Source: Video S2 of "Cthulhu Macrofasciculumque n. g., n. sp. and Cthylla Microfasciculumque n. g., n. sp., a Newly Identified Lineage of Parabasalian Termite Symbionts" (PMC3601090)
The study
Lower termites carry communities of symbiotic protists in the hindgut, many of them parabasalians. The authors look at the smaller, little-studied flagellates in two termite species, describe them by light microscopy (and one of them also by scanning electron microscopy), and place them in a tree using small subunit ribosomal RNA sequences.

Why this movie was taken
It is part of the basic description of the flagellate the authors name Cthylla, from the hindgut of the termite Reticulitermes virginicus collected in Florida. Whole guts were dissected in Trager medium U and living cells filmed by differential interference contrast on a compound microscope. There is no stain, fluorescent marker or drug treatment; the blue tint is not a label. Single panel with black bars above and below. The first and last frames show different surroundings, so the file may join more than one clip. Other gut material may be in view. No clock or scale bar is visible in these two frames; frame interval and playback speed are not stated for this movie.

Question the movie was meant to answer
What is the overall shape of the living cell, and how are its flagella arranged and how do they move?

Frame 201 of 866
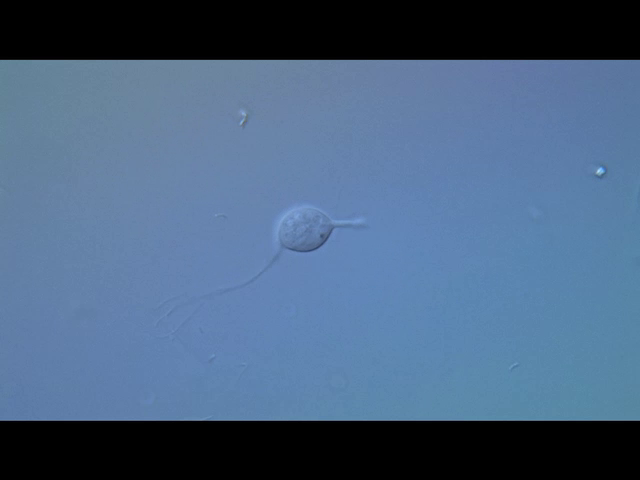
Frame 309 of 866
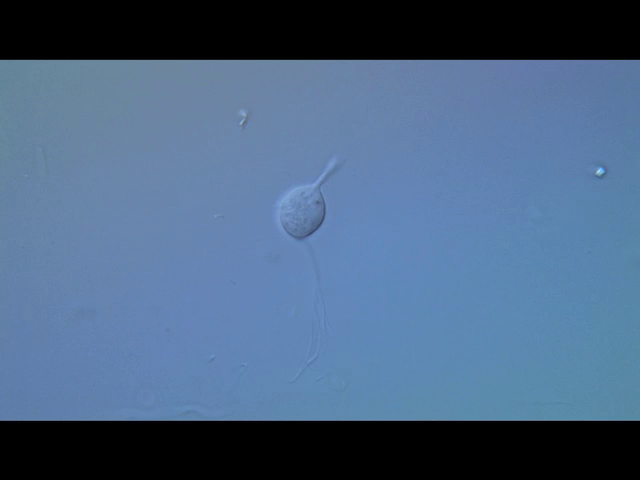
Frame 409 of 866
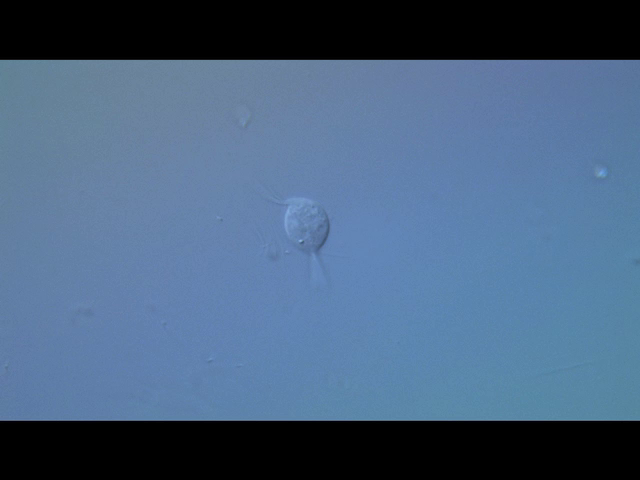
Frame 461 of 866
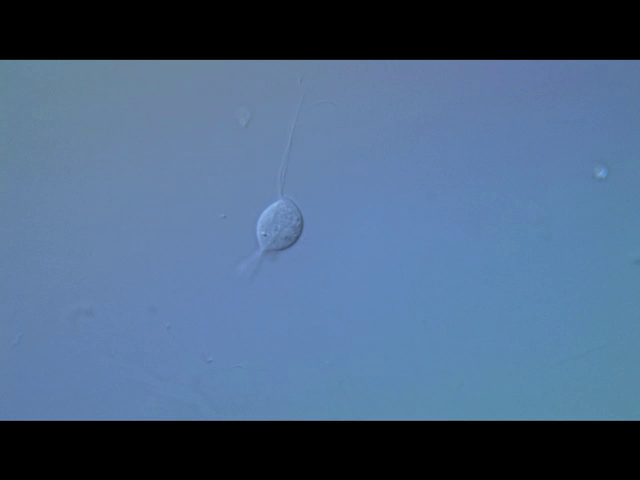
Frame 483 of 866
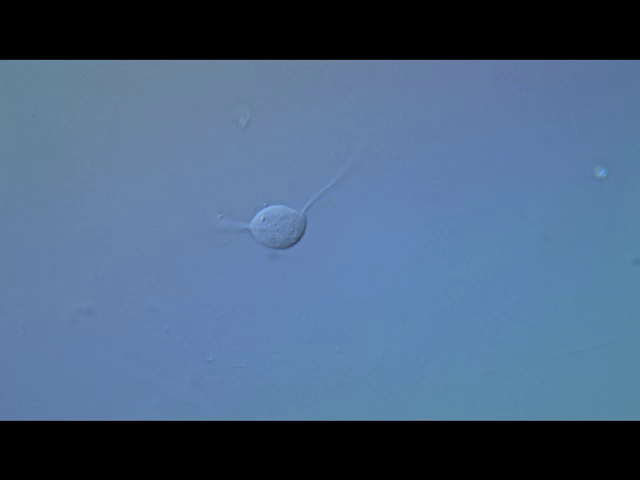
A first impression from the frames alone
The short filament's side conflicts with the simplest fixed-anatomy explanation. According to the notes, the filament stays on one flank in each cell and changes angle independently of the bundle, but it lies opposite the folding flank in the first cell and on the folding side in the second. The summary proposed different viewing angles. Viewing from the opposite face should also reverse the turning sense, yet both cells turn clockwise in the image. Inference: either the filament is not placed in a fixed way relative to the beat (for example an attached bacterium), or the turning sense is imposed by something outside the body plan, or the filament arises near the midline and shifts sides in projection. It is faint and often out of focus, so the side assignment needs care.

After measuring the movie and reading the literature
Rear filament lies on different flanks, no contradiction
In two living termite-gut flagellates a thin rear filament, probably the recurrent flagellum the authors describe, shows on opposite flanks although both cells fold their flagella and turn the same way; this does not contradict a fixed body plan, but how each cell was lying could not be measured.

What cannot be settled comes first: the movie gives no roll angle and never shows where the filament attaches, so the cause of the side difference is untested.

The observation itself holds, in two cells, one each way. With every frame rotated so that the stalk (the protruding axostyle) points right, cell 1 shows a thin filament only on the flank opposite the folding bundle, and cell 2 only on the folding flank. A line detector gave 31 against 4 hits in cell 1 and 24 against 6 in cell 2. Re-inspection removed 8 of the 31 as a debris ring and 2 of the 24 as the bundle; several more are faint. No filament was seen on the minority side, there or in 88 frames chosen without the detector, though in most of those no filament is visible at all. An earlier detector that caught the halo gave no side difference in cell 1 and was discarded.

Both cells fold the bundle along the clockwise flank and turn clockwise: 10 of 10 steps in cell 1, 5 of 6 in cell 2, with one step of +6 degrees. Turning follows the strokes, so it is not evidence separate from fold side.

The claimed conflict does not follow strictly. It requires the filament to lie in the plane of the fold. If it trails over the upper or lower face, a modest roll can move it to the other flank while the fold stays put. A calculation gives 28 to 50% of randomly rolled pairs for filaments 30 to 90 degrees from the fold. But if roll is held within 40 degrees, only filaments well away from the fold plane (22% at 60 degrees, 50% at 90, none at 45) would do this. That every cell in both movies folds on the same flank suggests roll is not random, which weakens this account. A focus test hinted that the filaments lie at different depths, but was confounded by body focus. A flexible flagellum near the midline remains a serious rival.

The filament is most likely the recurrent flagellum: it bends and swings independently, and the authors report one in Cthylla, with Figure 4A apparently showing cell 2. An attached bacterium is less likely but untested. In the related Cthulhu movie one cell has a filament on the folding side, with the authors' warning that a stray anterior flagellum could look alike.

The paper does not compare filament flank with turning. Apart from it, the nearest paper opened concerns fixed beat polarity in Leishmania. What is left is a difference between two cells that needs no new biology. Interest is low.

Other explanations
1. Flexible recurrent flagellum inserted near the midline, resting on either side without any roll difference: about 30%. For: it swings widely. Against: no side change was seen in either cell (2 of 2) across many strokes; passive lag behind clockwise turning would suit cell 1 but not cell 2. Not separable from roll with these data.

2. Attached bacterium or rod in one or both cells: about 9%. For: often a short isolated line, base unseen, free rods nearby in clip 2. Against: stays by the stalk through repeated turns and changes shape (301-303, 601). No test (stain, SEM of Cthylla) exists here.

3. Filament placement really differs between individuals relative to the stroke: about 4%. For: 1 cell each way. Against: nothing requires it.

4. Turning imposed from outside: about 1%. Against: stepwise with strokes, with creep back. For: all cells turn the same way.

5. Wrong side assignment or mirrored clip: about 1%. The first detector failed, but visible frames agree.

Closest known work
PMC3601090 (opened): nearest. Same cells; reports the probable recurrent flagellum and the hook-and-unbundle stroke. Left as new: only the comparison of filament flank with fold side and turning sense, in 2 cells.

PMC7595685 (opened, passages): Leishmania's asymmetric beat is fixed relative to cell structures and rotates the cell. Same general question, answered with labelled structures; different organism, single flagellum, no recurrent flagellum.

PMC8630684 (not opened; opening of abstract only): filaments in trichomonad flagella; not about flank or turning. Searches 22, 23, 24, 28 and 32 returned nothing on recurrent-flagellum side versus turning in parabasalians; they cover open-access titles and abstracts only, so older descriptions are not excluded.

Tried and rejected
Tracking by opened threshold and disc matching lost the cell; replaced in a check. The first ridge detector was even-sided in cell 1 because of the halo; discarded. Focus as a proxy for depth: inconclusive. Side switch within a cell: 0 of 2 cells. Drift as the cause of turning: rejected, steps follow strokes. Tracing the filament to its base: not possible here.

